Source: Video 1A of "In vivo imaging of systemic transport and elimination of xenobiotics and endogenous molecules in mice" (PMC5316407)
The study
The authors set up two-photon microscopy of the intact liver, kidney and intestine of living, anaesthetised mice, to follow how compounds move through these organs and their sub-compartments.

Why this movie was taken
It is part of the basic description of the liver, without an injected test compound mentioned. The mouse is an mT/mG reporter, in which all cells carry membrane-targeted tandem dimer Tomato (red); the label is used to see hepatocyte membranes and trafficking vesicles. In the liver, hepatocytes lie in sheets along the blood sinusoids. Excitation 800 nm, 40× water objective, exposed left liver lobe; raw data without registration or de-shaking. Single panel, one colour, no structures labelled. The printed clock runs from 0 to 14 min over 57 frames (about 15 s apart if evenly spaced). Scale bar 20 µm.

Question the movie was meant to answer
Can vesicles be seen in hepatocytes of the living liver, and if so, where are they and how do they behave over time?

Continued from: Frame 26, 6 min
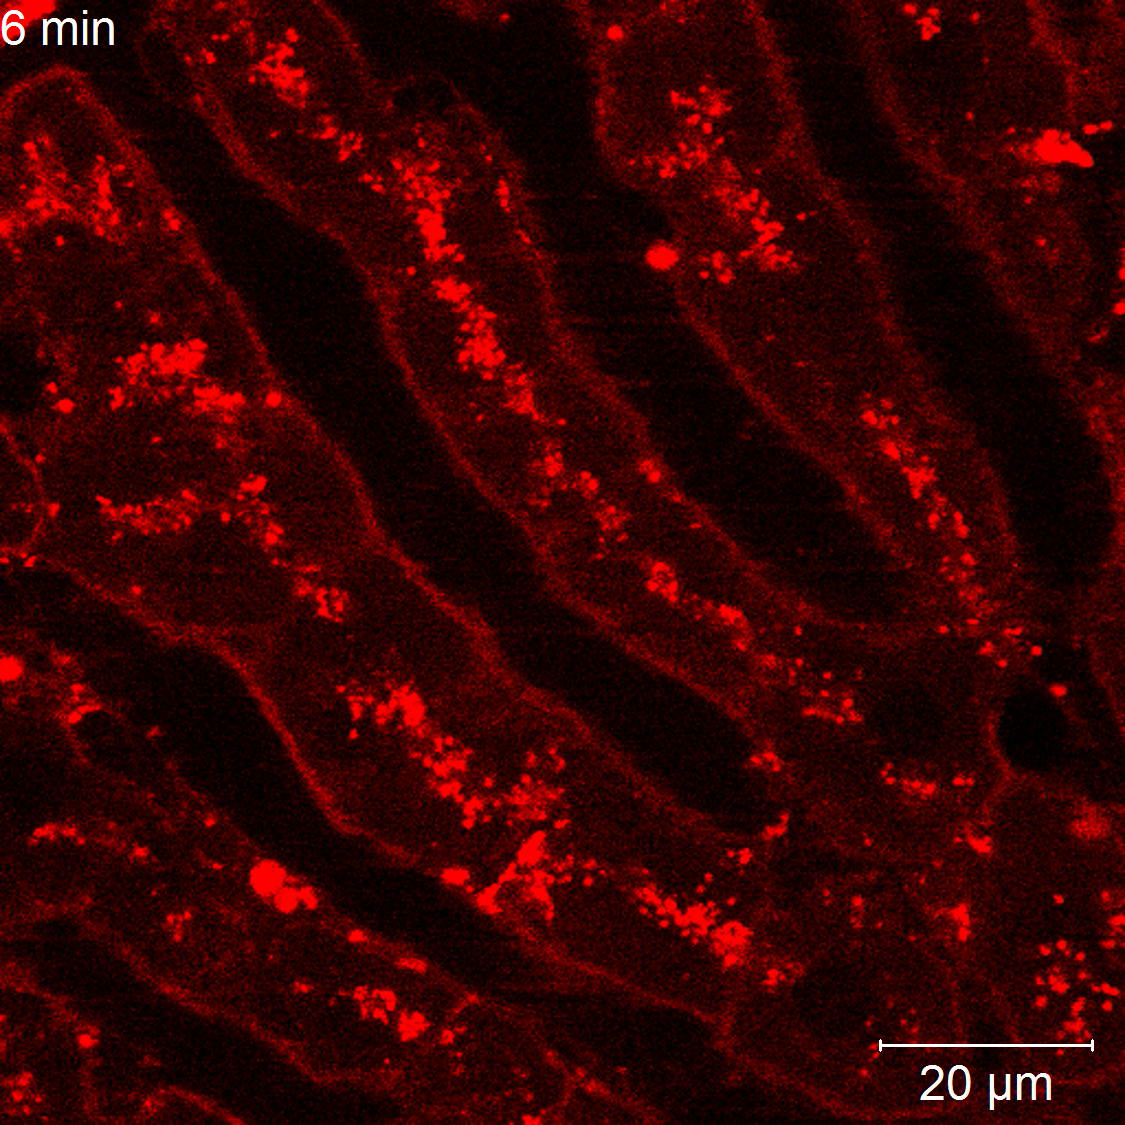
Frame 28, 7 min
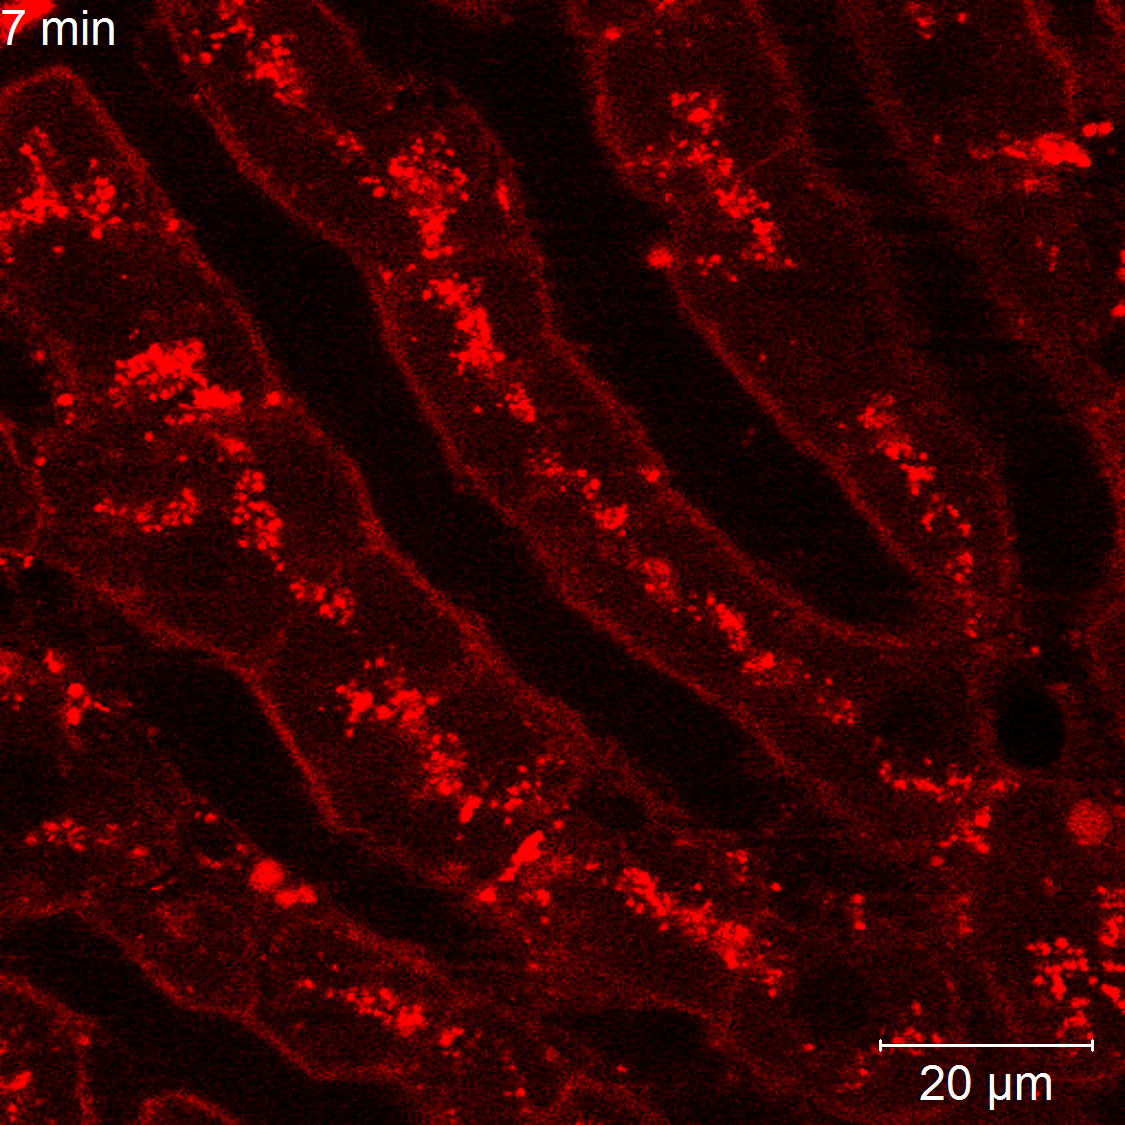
The hepatocytes keep their vesicle pools along the plate midlines, while another shift of the tissue through focus, larger in the second half of this interval, shows more of how the pools connect. Beside the round dark space, a short row of puncta lengthens and meets a second cluster at an angle, forming a bent chain, whereas the chain in the long, narrow plate breaks into segments. Chains joining in one place and parting in another fit a plane cutting a bent or branched canalicular network. Puncta regroup within the pools, with no directed movement to either pole.

The branched body at the plate edge loses its triangular outline, leaving an oblique bar and a detached piece. The sinusoid border beside it fades too, so this favours a changed section over process retraction. The round body on the other sinusoid shrinks in place.

Near the dark space, a hazy body sharpens steadily into a granular disc about 4 µm across. It is probably coming into focus; it could be a large compartment or part of a non-parenchymal cell.

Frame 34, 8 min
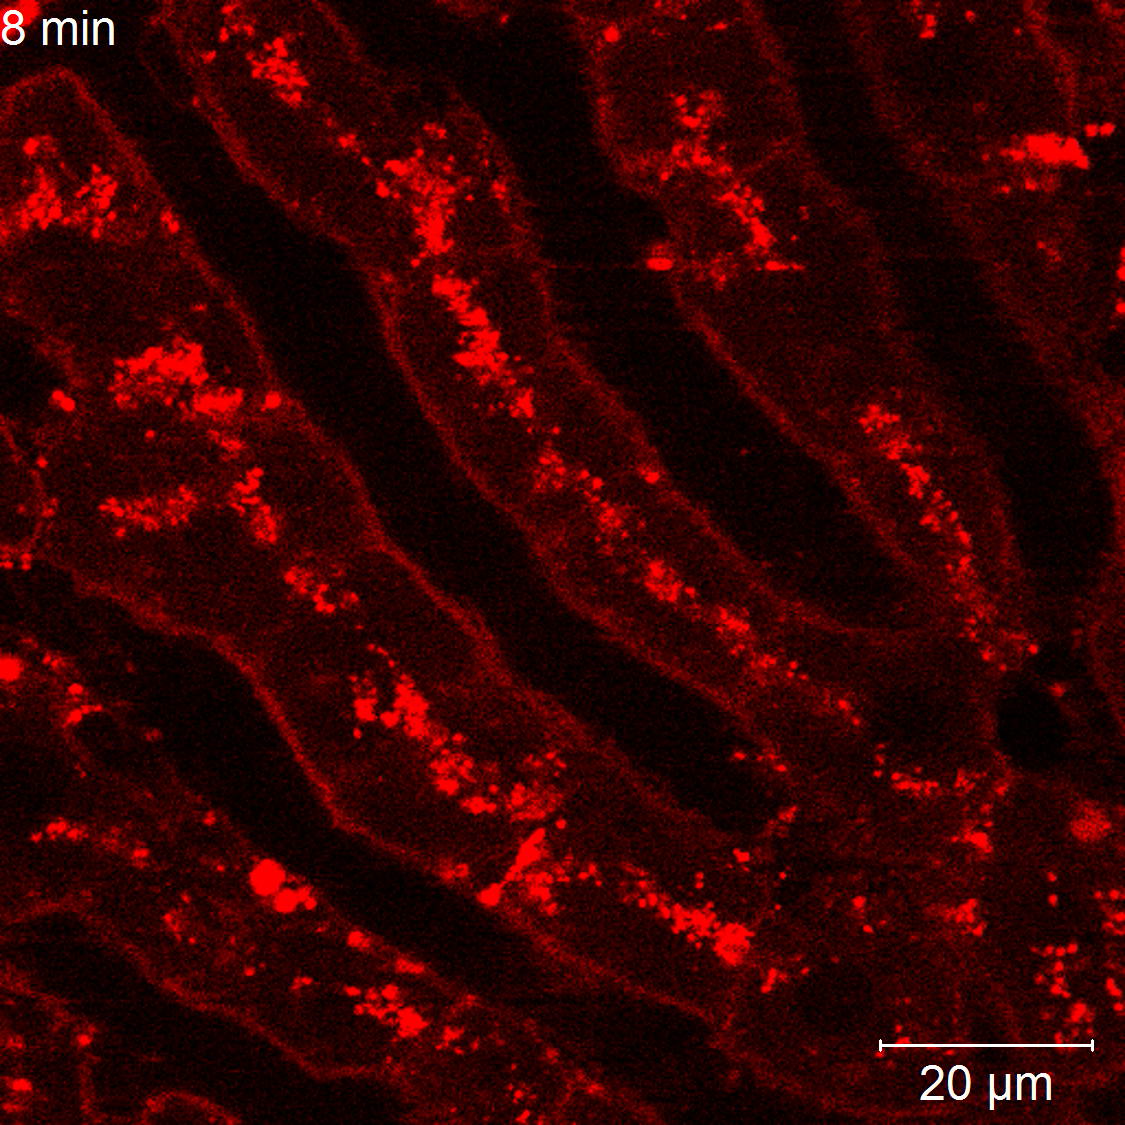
The hepatocytes keep their vesicle pools along the plate midlines through another gradual change of section, in which two sinusoids reach farther between the plates. In the long, narrow plate, the upper segments of the chain close up again, and the chain in the next plate lengthens toward the dark space. Chains that part and rejoin fit a stable pericanalicular network crossed at different depths, not pools being dismantled and rebuilt. Puncta still regroup only locally. In one cluster of the broad plate, an unlabelled gap about 2 µm wide opens among the puncta; it may be a canaliculus cut across, a lipid droplet, or chance spacing.

At the plate edge, the oblique bar regains a thin link to its detached piece early in the interval and keeps it, while the sinusoid below opens. This supports one irregular cell, probably stellate or Kupffer, that was never broken up. Small bright bodies also appear gradually on the blood side of the plate across that sinusoid; they could be parts of similar cells or vesicles below the membrane.

The granular disc dims slightly but stays visible, as expected for a lasting structure near the edge of focus. The specks in the sinusoid with the round body remain in the lumen, so they are not being carried off by flow. The round body's final flattening is probably movement during the scan.

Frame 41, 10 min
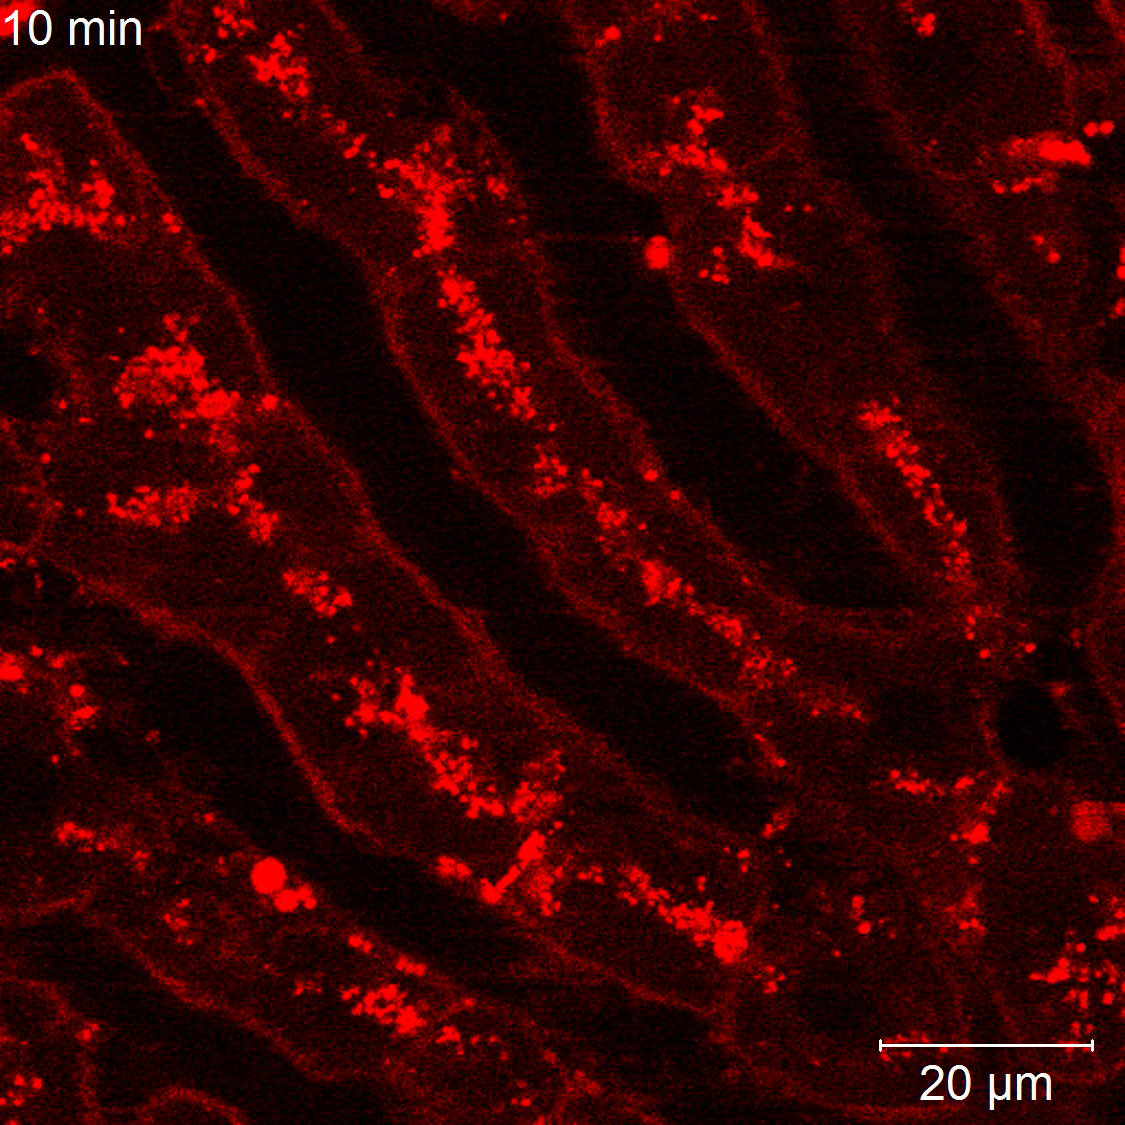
The hepatocytes hold their pericanalicular pools almost unchanged through this interval, with less tissue movement than before. The chain in the long, narrow plate and the clusters in the broad plate keep their places and overall outlines while puncta inside them regroup over about a micrometre. The pools therefore outlast the arrangement of their members: many puncta can be matched from one scan to the next, but most lose their identity over a few minutes, so exchange of vesicles with the rest of the cell remains possible. In the broad plate, puncta now surround the 2 µm unlabelled gap almost completely. The large cluster spreads again into a granular cloud, and the pool at the far end of the field gathers and loosens repeatedly; shifting focus could explain both.

Since the start, the sinusoidal borders have lost about a fifth of their signal, probably by bleaching of tdTomato, while bright punctate signal covers more of the plates. The two signals are thus parting, which suggests they do not share one source or one fate.

On the blood side, the round body regains its circular outline at the same site, supporting scan movement as the cause of its flattening. The bar keeps its link to the piece beside it, consistent with one anchored cell. The granular disc stays in place, which favours a persistent structure. Specks in the sinusoid with the round body creep a few micrometres along the lumen.

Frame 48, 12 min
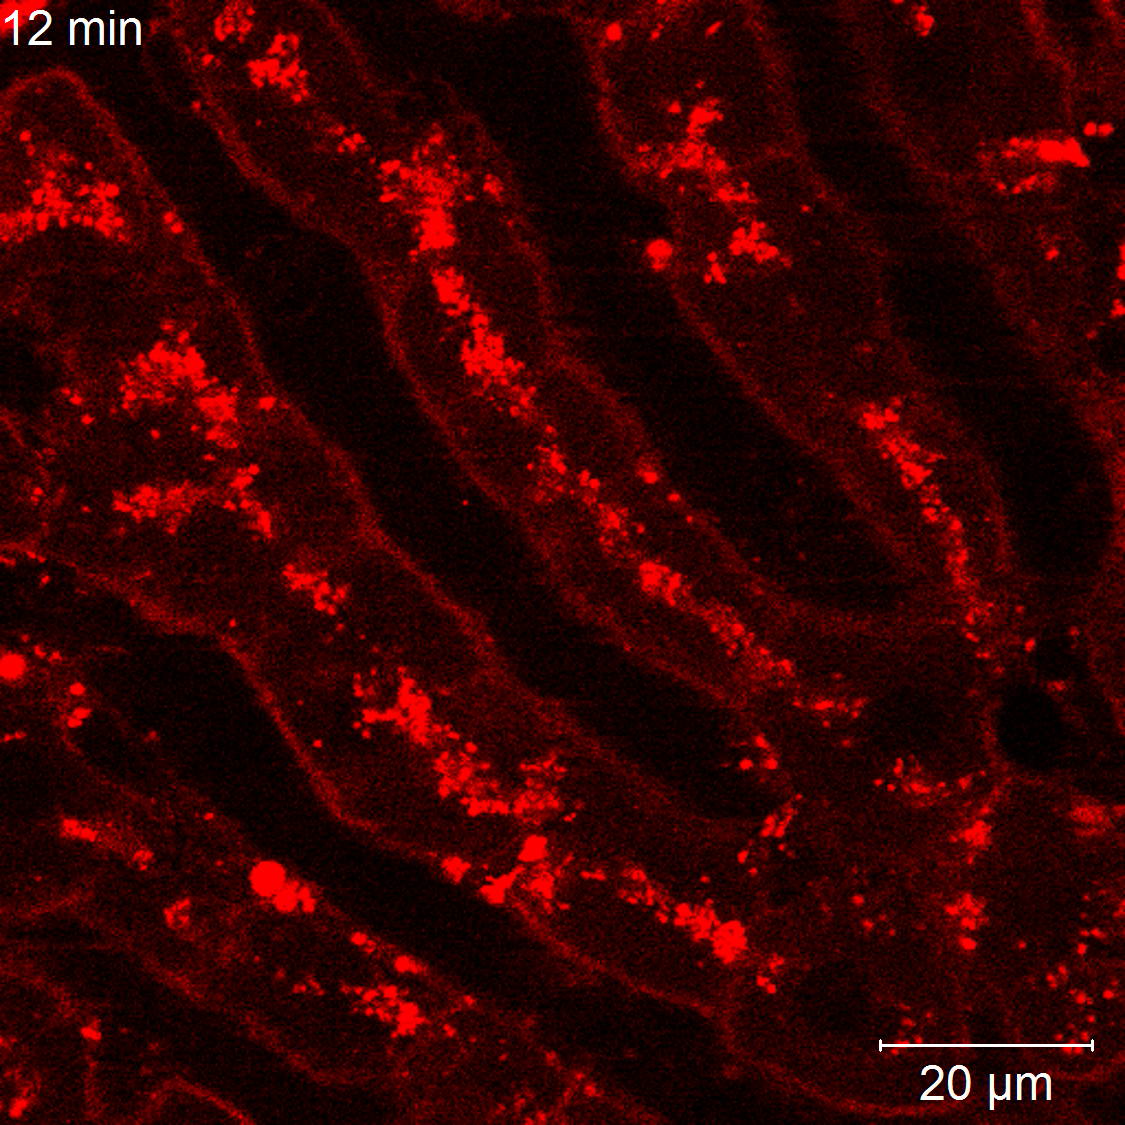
On the blood side, a pale rounded body about 8 µm across comes into view in the long sinusoid just after 10 min, within one scan. It has a faint outline and one or two bright specks at its edges, and over the next minute and a half it moves about 5 µm along the lumen. Its size and slow travel fit a leukocyte crawling on the sinusoidal wall, though no marker identifies it; plasma flow would have carried a free cell out of view between scans.

The hepatocytes keep their vesicle pools pericanalicular through another change of section, and neighbouring pools change in opposite ways. Around 11 min, the dense pool at the far end of the field becomes scattered puncta and stays that way, while a nearby cluster below the round dark space becomes brighter and more compact. The granular disc between them dims, and a second dark gap opens beside the round space. Such linked changes suggest the tissue tilted or slid through focus; they do not show one pool supplying another. In the long, narrow plate, the chain persists as its puncta regroup locally.

A group of granules at the blunt end of a sinusoid, faint until now, becomes clear in one step with the other changes, so it probably entered the plane. They could be vesicles below the membrane or parts of a non-parenchymal cell. The oblique bar loses its link briefly near 11 min and has it back by 12 min, consistent with one irregular cell cut at changing depth.

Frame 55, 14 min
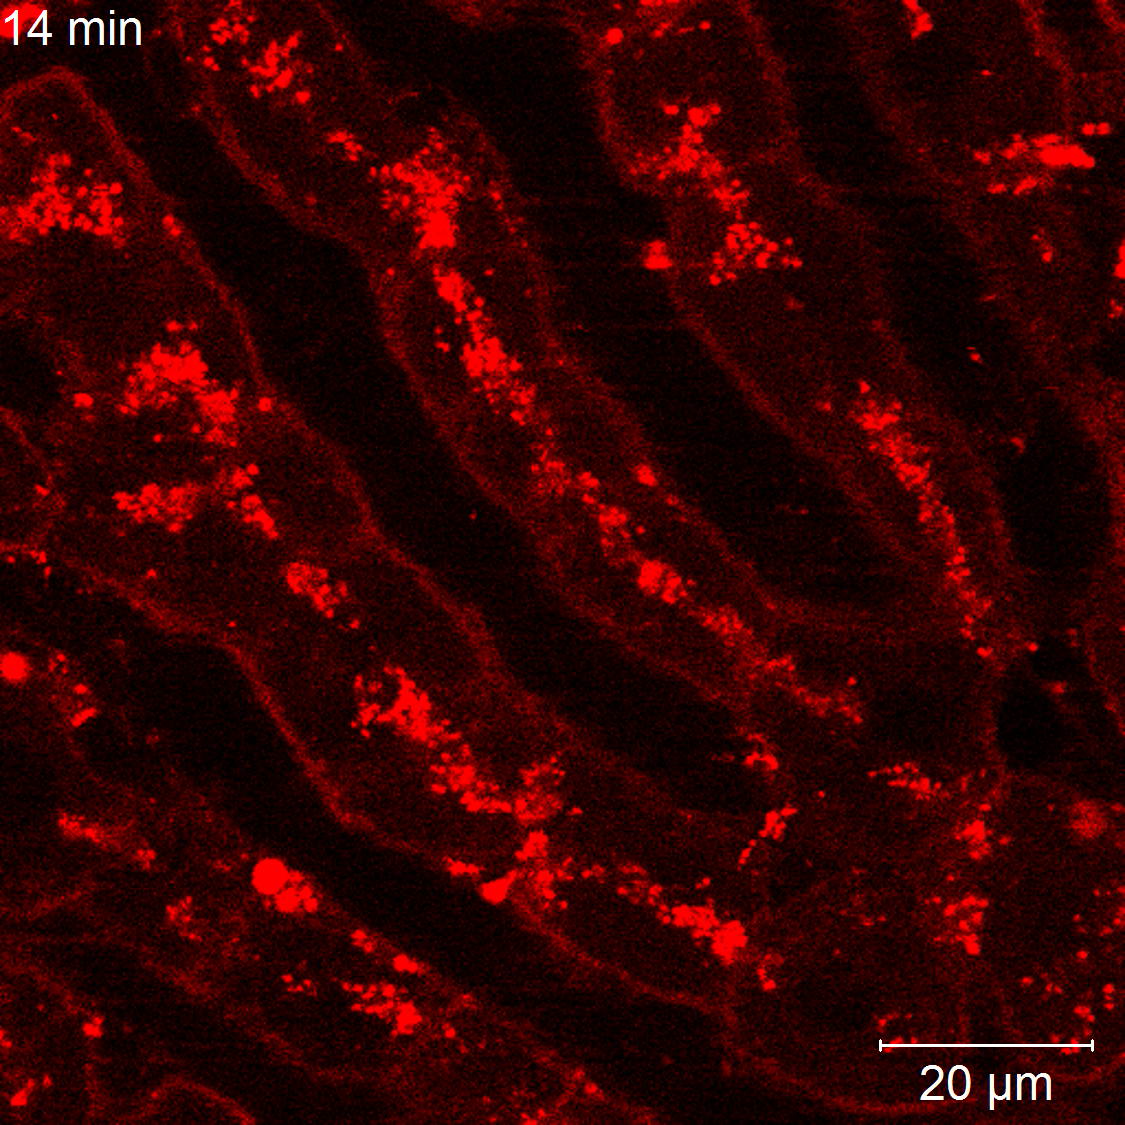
The hepatocytes keep their pericanalicular pools along the plate midlines, where they began. Over these two minutes the long, narrow plate keeps its chain, and a cluster at its lower end becomes continuous with it. New borders between hepatocytes appear near the round dark space, so a shift of section probably contributes to that joining. In the broad plate, puncta still surround the small unlabelled gap, now less completely; its persistence favours a canaliculus cut across or a lipid droplet over chance regrouping.

The sinusoidal borders have by now lost about a quarter of their starting signal without becoming wider, while bright punctate signal covers about a third more area than at the start. Bleaching of tdTomato explains the first but not the second; more organelles in the section, accumulation in the pools, or changing autofluorescence could.

On the blood side, the pale rounded body creeps a little farther down the long sinusoid and fades, as expected if it crawls out of the plane. Farther along the same sinusoid, a bright speck drifts only 1–2 µm in two minutes, so it is probably attached. The granules at the blunt end persist. The irregular cell's bar separates from its piece again, and the piece becomes compact. The round body stays attached while its outline flattens.

These puncta regroup locally within lasting, polarised pools, which fits organelles retained near the canaliculus, but the sampling and focus shifts leave fusion, secretion and transport between the poles unresolved.

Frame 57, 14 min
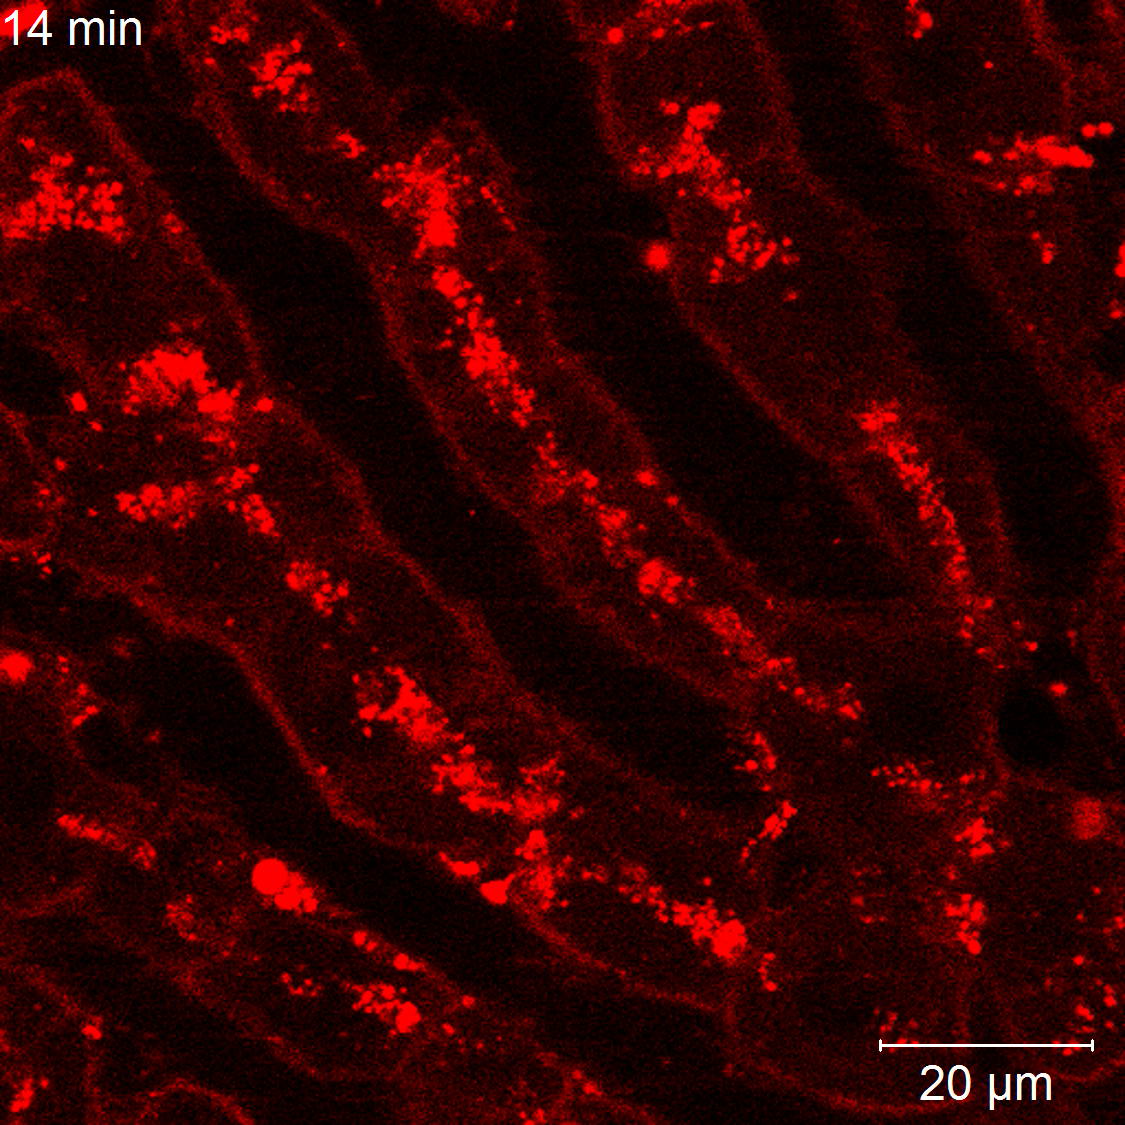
The hepatocytes hold their pericanalicular pools through this last half minute, with puncta shifting only slightly inside them. At one end of the broad plate, the large cluster's lower lobe tightens late while the two puncta above it fade, but nearby plate borders shift and the sinusoid beside the rightmost plate opens into a longer channel. A small change of section therefore explains this at least as well as vesicle traffic.

On the blood side, the round body regains its circular outline at the same site, again as expected for an attached structure distorted by scan movement. A thin streak about 5 µm long crosses the long sinusoid and is gone by the next scan. It was probably a small tdTomato-labelled body, such as a platelet, swept past; a leukocyte would be thicker. Farther along the same lumen, the attached speck has not moved, so a fast body passed a fixed one. That would mean blood was still flowing, though one streak cannot prove perfusion.

